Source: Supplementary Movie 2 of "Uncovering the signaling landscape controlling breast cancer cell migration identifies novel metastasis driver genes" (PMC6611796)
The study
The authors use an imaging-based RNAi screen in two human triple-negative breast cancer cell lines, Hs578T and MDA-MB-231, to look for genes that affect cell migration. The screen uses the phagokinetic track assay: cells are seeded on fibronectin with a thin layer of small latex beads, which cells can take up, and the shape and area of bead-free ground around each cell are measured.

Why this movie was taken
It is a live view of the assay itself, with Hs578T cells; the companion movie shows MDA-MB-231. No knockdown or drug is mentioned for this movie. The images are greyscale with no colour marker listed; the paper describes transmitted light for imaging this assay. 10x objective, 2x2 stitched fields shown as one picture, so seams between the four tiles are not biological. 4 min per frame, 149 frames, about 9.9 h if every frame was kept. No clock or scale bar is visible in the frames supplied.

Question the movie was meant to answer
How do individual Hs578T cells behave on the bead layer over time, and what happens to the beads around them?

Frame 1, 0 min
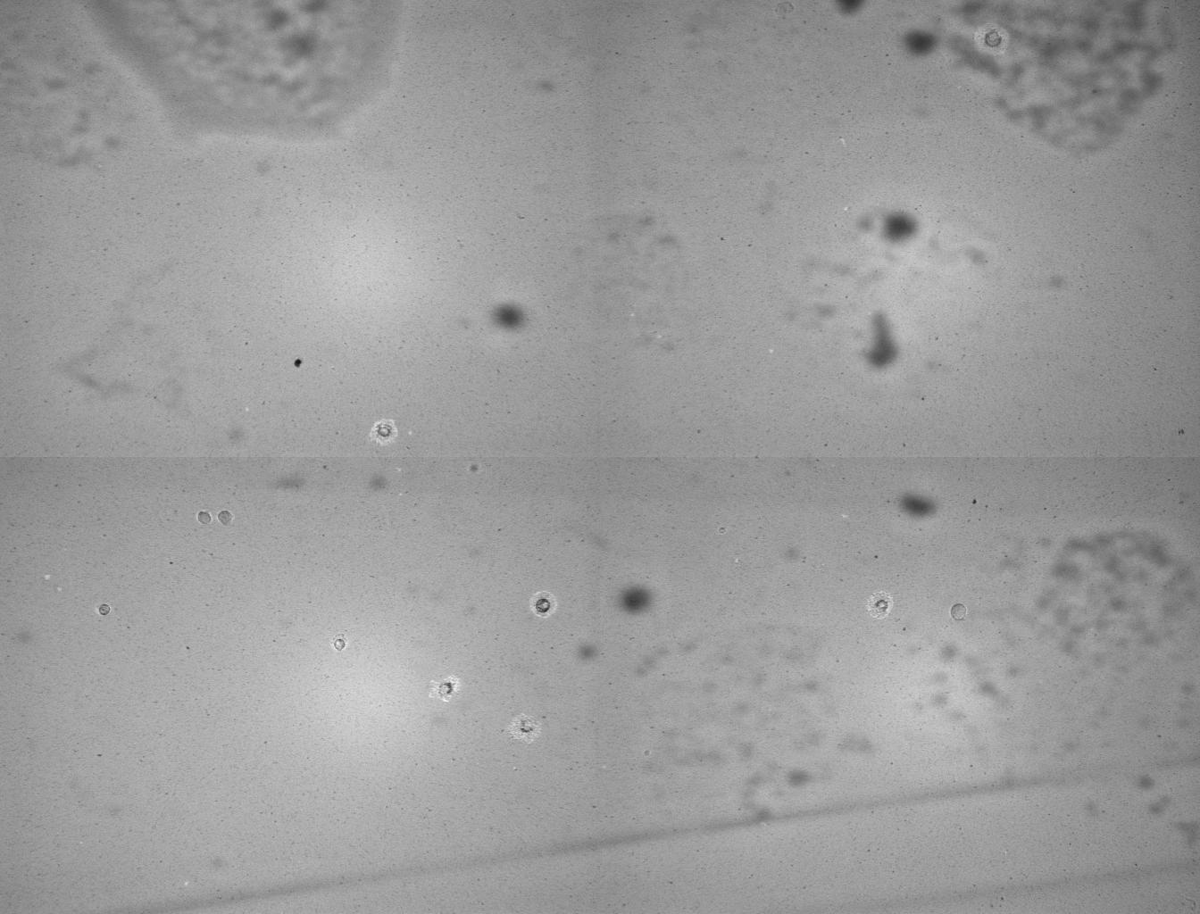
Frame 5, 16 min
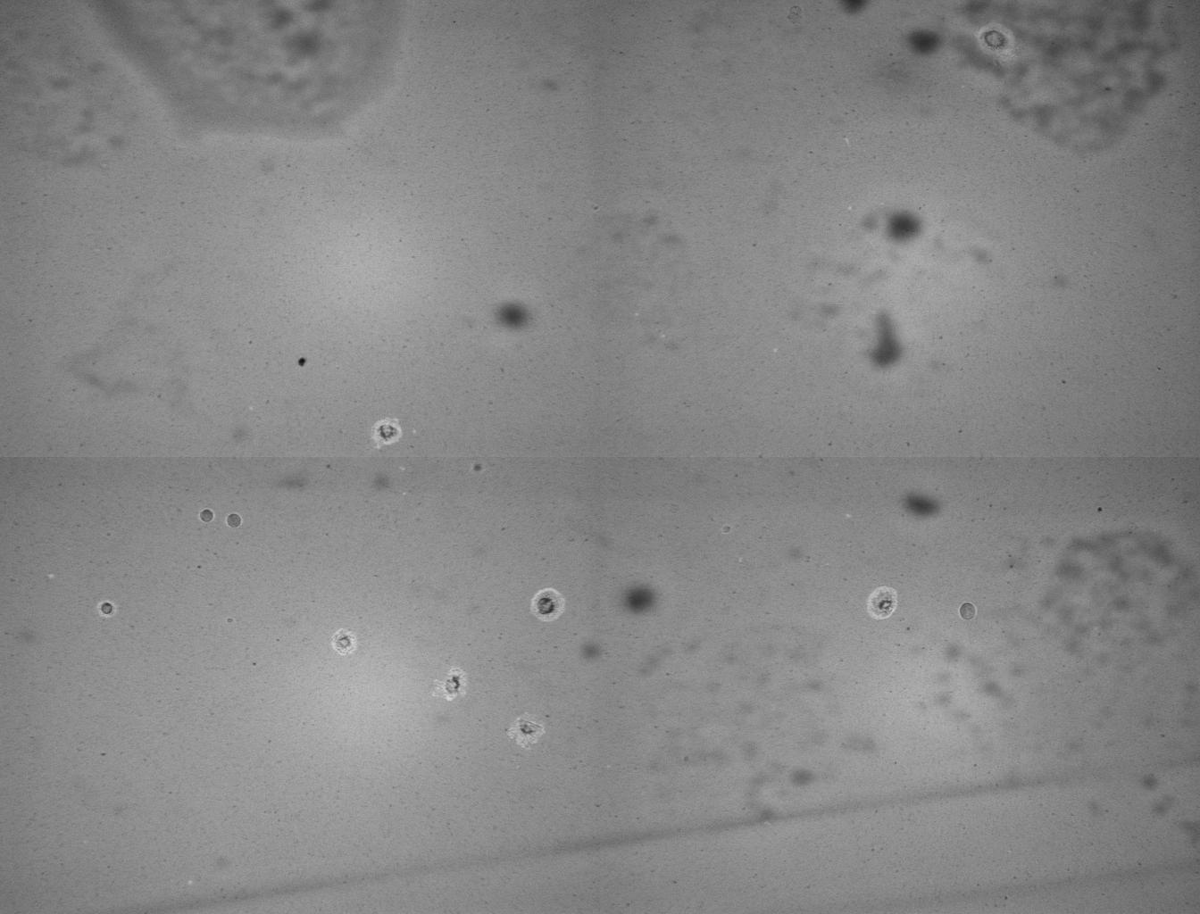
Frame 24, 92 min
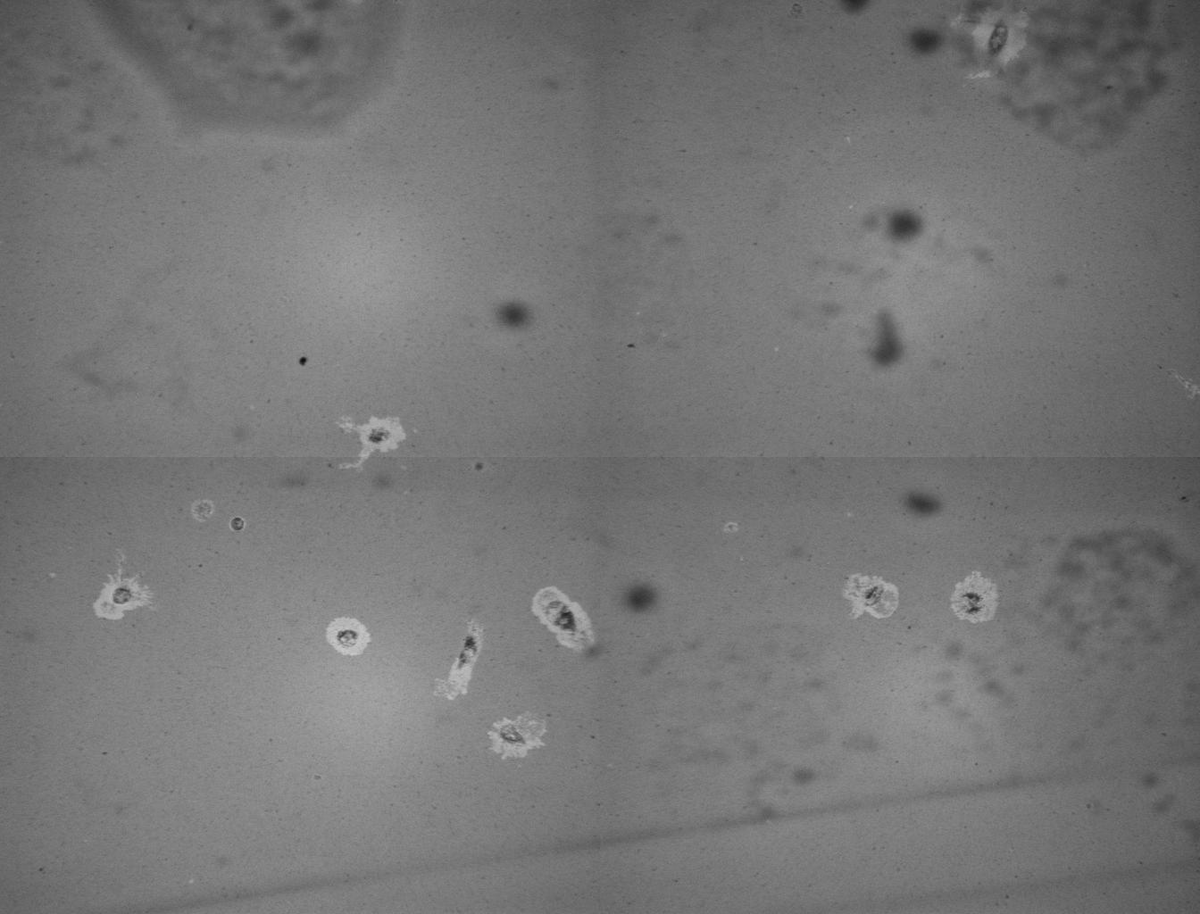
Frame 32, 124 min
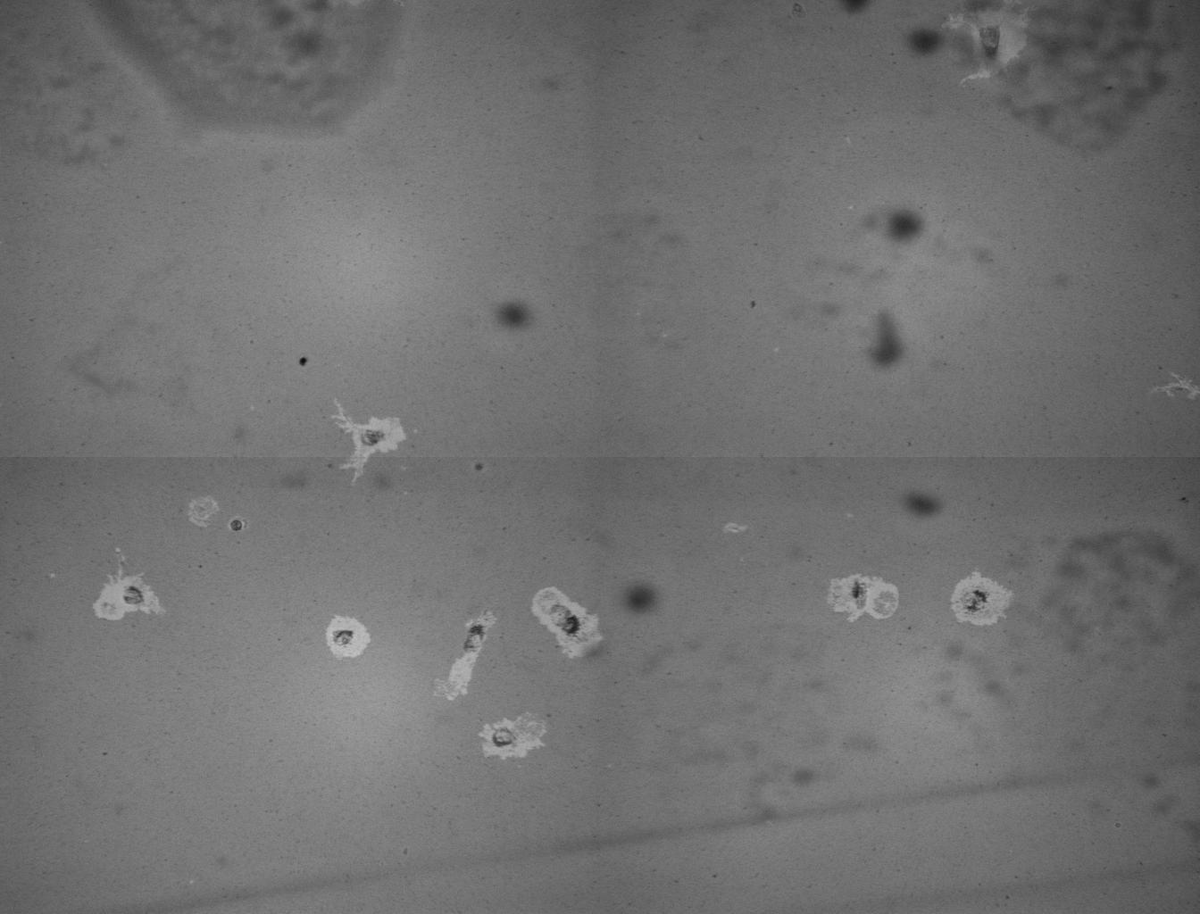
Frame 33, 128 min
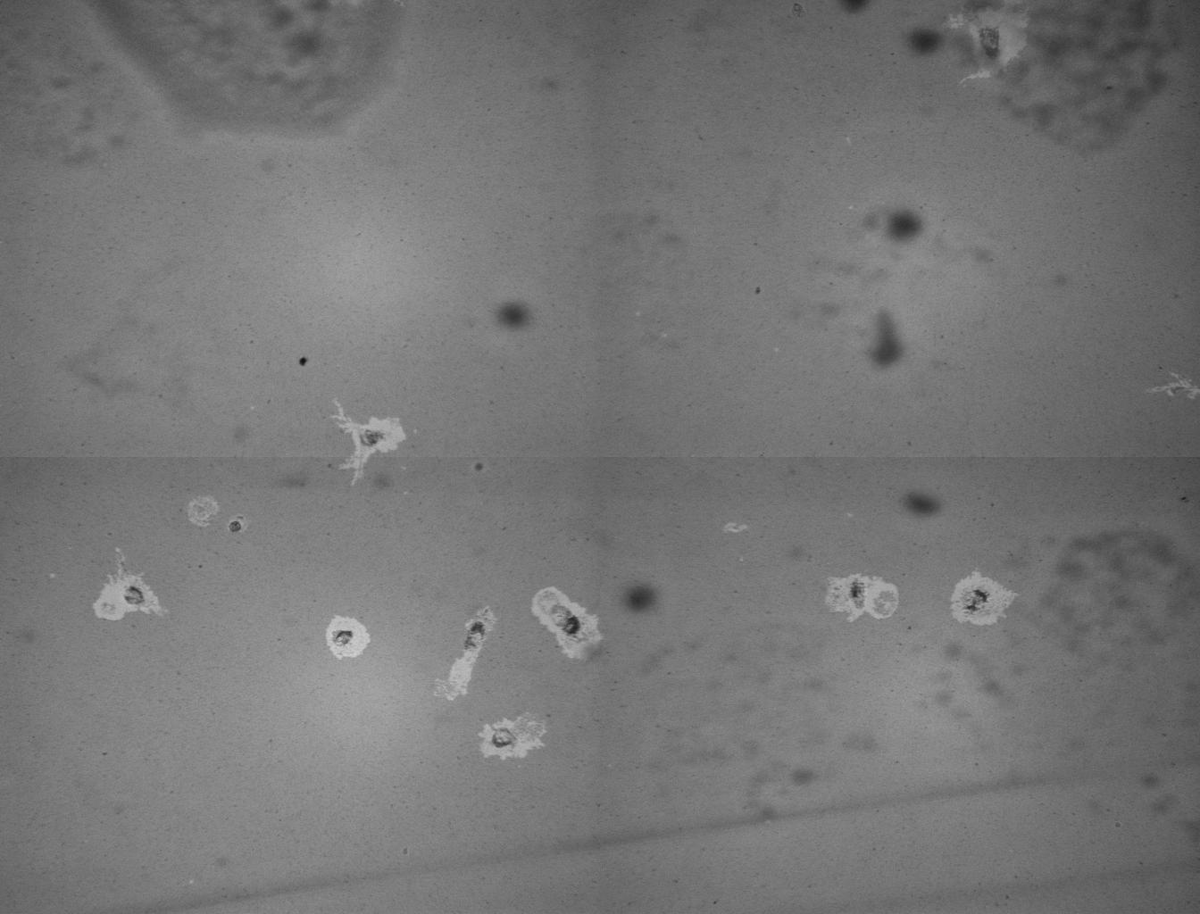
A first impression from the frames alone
A narrow wavy track grows with no cell-sized body. Seen: a small object sits where the track begins from 0 min. From about 108 min a thin bare line leaves that spot, hooks and undulates, and by about 480 min ends near the couple's clearing. It is much narrower than any cell track, and earlier notes record a small ring at the growing tip. Known: anucleate cell fragments can crawl because protrusion and adhesion do not need a nucleus. Inference: this is a motile cytoplast or a very small cell that strips beads for hours. Growth stops close to the larger clearing, but whether it meets that cell cannot be resolved. In the assay it would count as a long thin single-cell track.

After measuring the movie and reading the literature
Tiny crawling body clears its own bead-free track
In one breast-cancer migration movie, a single body about a quarter to a third as wide as an unspread cell settles, spreads, and moves for about 7 hours, leaving a thin zig-zag bare track; it may be a piece of a cell without a nucleus, but no stain tests this.

Two limits come first. Nothing in this movie stains DNA, and the one image test I had for a missing nucleus failed its control. The rest is one event in one Hs578T movie.

Cells on the bead layer each expose a bare patch as they spread and crawl. Among them is one body far too small to look like a usual cell. From the first frame it is a dark dot with a bright rim, 3.7-3.9 px across its core, against 11.8-15.6 px in three unspread cells. It first clears a small ring. At about 96-112 min the ring elongates, and the body moves right, down, right again and finally forks. Cleared area rises from 17 px at frame 11 to 757 at frame 122, then almost stops at 786. The track averages 8-10 px wide; neighbouring cell clearings reach 37-67 px, though projections of cells draw lines just as thin. A faint ring stays at the tip to the end.

It is not an imaging artefact: later drift is at most 1 px and control windows gave 0-46 px against 804. It is not a neighbour's process: it starts alone and ends with 20 px of intact beads between it and the couple. Radial spreading, then slow growth with sharp turns, argues against a dragged fibre. A self-propelled adherent body is the best account (inference).

Its identity is open. Small size favours a cytoplast. At first its lack of a dark core seemed to as well: seven cell regions were darker. But a late-attaching full-sized cell also had no dark pixels from frame 26 to 52, so this is not evidence of a missing nucleus. Cut anucleate leukocyte fragments bleb rather than keep migrating (PMC4552846), whereas enucleated cells are reported to move on flat surfaces (cited in PMC7500557). I put cytoplast at about 0.5, with a mini-cell or small contaminating cell the main rival.

It did not repeat: 1 of 2 small rimmed dots in Movie 2 made a track and 0 of 15 in the MDA-MB-231 movie did.

The passages and figures examined do not mention it. Tracks without a cell were excluded and the software finds cells by darkness, so this track would probably be dropped, not counted as the first reader said.

Movement of fragments is long known; what is left as new is one example of a sub-cellular body writing its own bead track. Nuclear and membrane dyes would decide it.

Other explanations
1) Very small nucleated cell, micronucleated mini-cell, or small contaminating cell/platelet-like body (about 0.35). For: nothing here tests DNA; a full-sized cell also lost its dark core for over 100 min. Against: core only 3.7-3.9 px.
2) Contaminating amoeba, yeast or similar (about 0.05). For: size. Against: no division seen; radial spreading like its neighbours.
3) Thin process of a neighbouring cell (about 0.03). For: cell projections here draw equally thin lines. Against: body present before any neighbour approaches; 20-px bead-covered gap at the end.
4) Fibre or debris dragged by flow (about 0.03). Against: radial spreading, slow growth with sharp turns over hours, dots alongside still.
5) Bead peeling, stitching, compression or focus artefact (about 0.02). Against: sharp edge, monotonic growth, control windows 0-46 px, drift no more than 1 px after the start.
Remainder: unidentified.

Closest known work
Nearest opened: PMC7500557 (passages). Same: enucleated mammalian cells including a tumour line (HT1080); cites earlier work that the nucleus is dispensable for polarity and 1D/2D migration (Graham 2018; Goldman 1973, neither opened). Differs: deliberate enucleation, AFM mechanics, no bead tracks. Left as new: one untreated-movie example of a sub-cellular body making its own phagokinetic track.
PMC4552846 (passages): needle-cut anucleate Dictyostelium and leukocyte fragments bleb rather than continue migrating; a precedent that partly speaks against the cytoplast reading.
PMC2195451 (passages): the PKT method; discards debris and cell-less tracks.
PMC5206284 (search abstract only): model of lamellipodial fragments switching between symmetric rest and polarised movement, like the ring-then-crawl sequence.
PMC4029798 (passages): no relevant fragments found.
PMC12341899, PMC6841717 (abstracts only): enucleated amoebae migrate.
From memory, lead only: tumour microparticles crawling in lung vessels (Headley 2016); not retrieved in a check.

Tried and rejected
Dark-core test for a nucleus: seven cell regions all reached minima of -43 to -109 and the fragment -3 to -7, but that set left out the late-attaching cells. Adding s1 broke the test: -5 to -15 with 0 px below -15 from frame 26 to 52, and -11 at frame 130; s2 also had 0 px at frame 52. With a wider window the fragment's minimum is -8 to -11. I no longer use it as evidence for a missing nucleus.
Isolated-clearing search: found the known track at frames 25, 60, 100, 147 (positive control); other small Movie 2 hits lay on projections, parts of larger clearings or uneven bead patches.
Rimmed-dot search: Movie 2 gave this body and a static dot at 891,54 with no track; Movie 1 gave 15, all static dots or parts of full-sized cells. The detector may miss fragments already spread.
GFP Movie 3: four tracked small bright round bodies on or beside cells, not informative.
Skeleton length was too noisy for speed. Pixel size is not given.

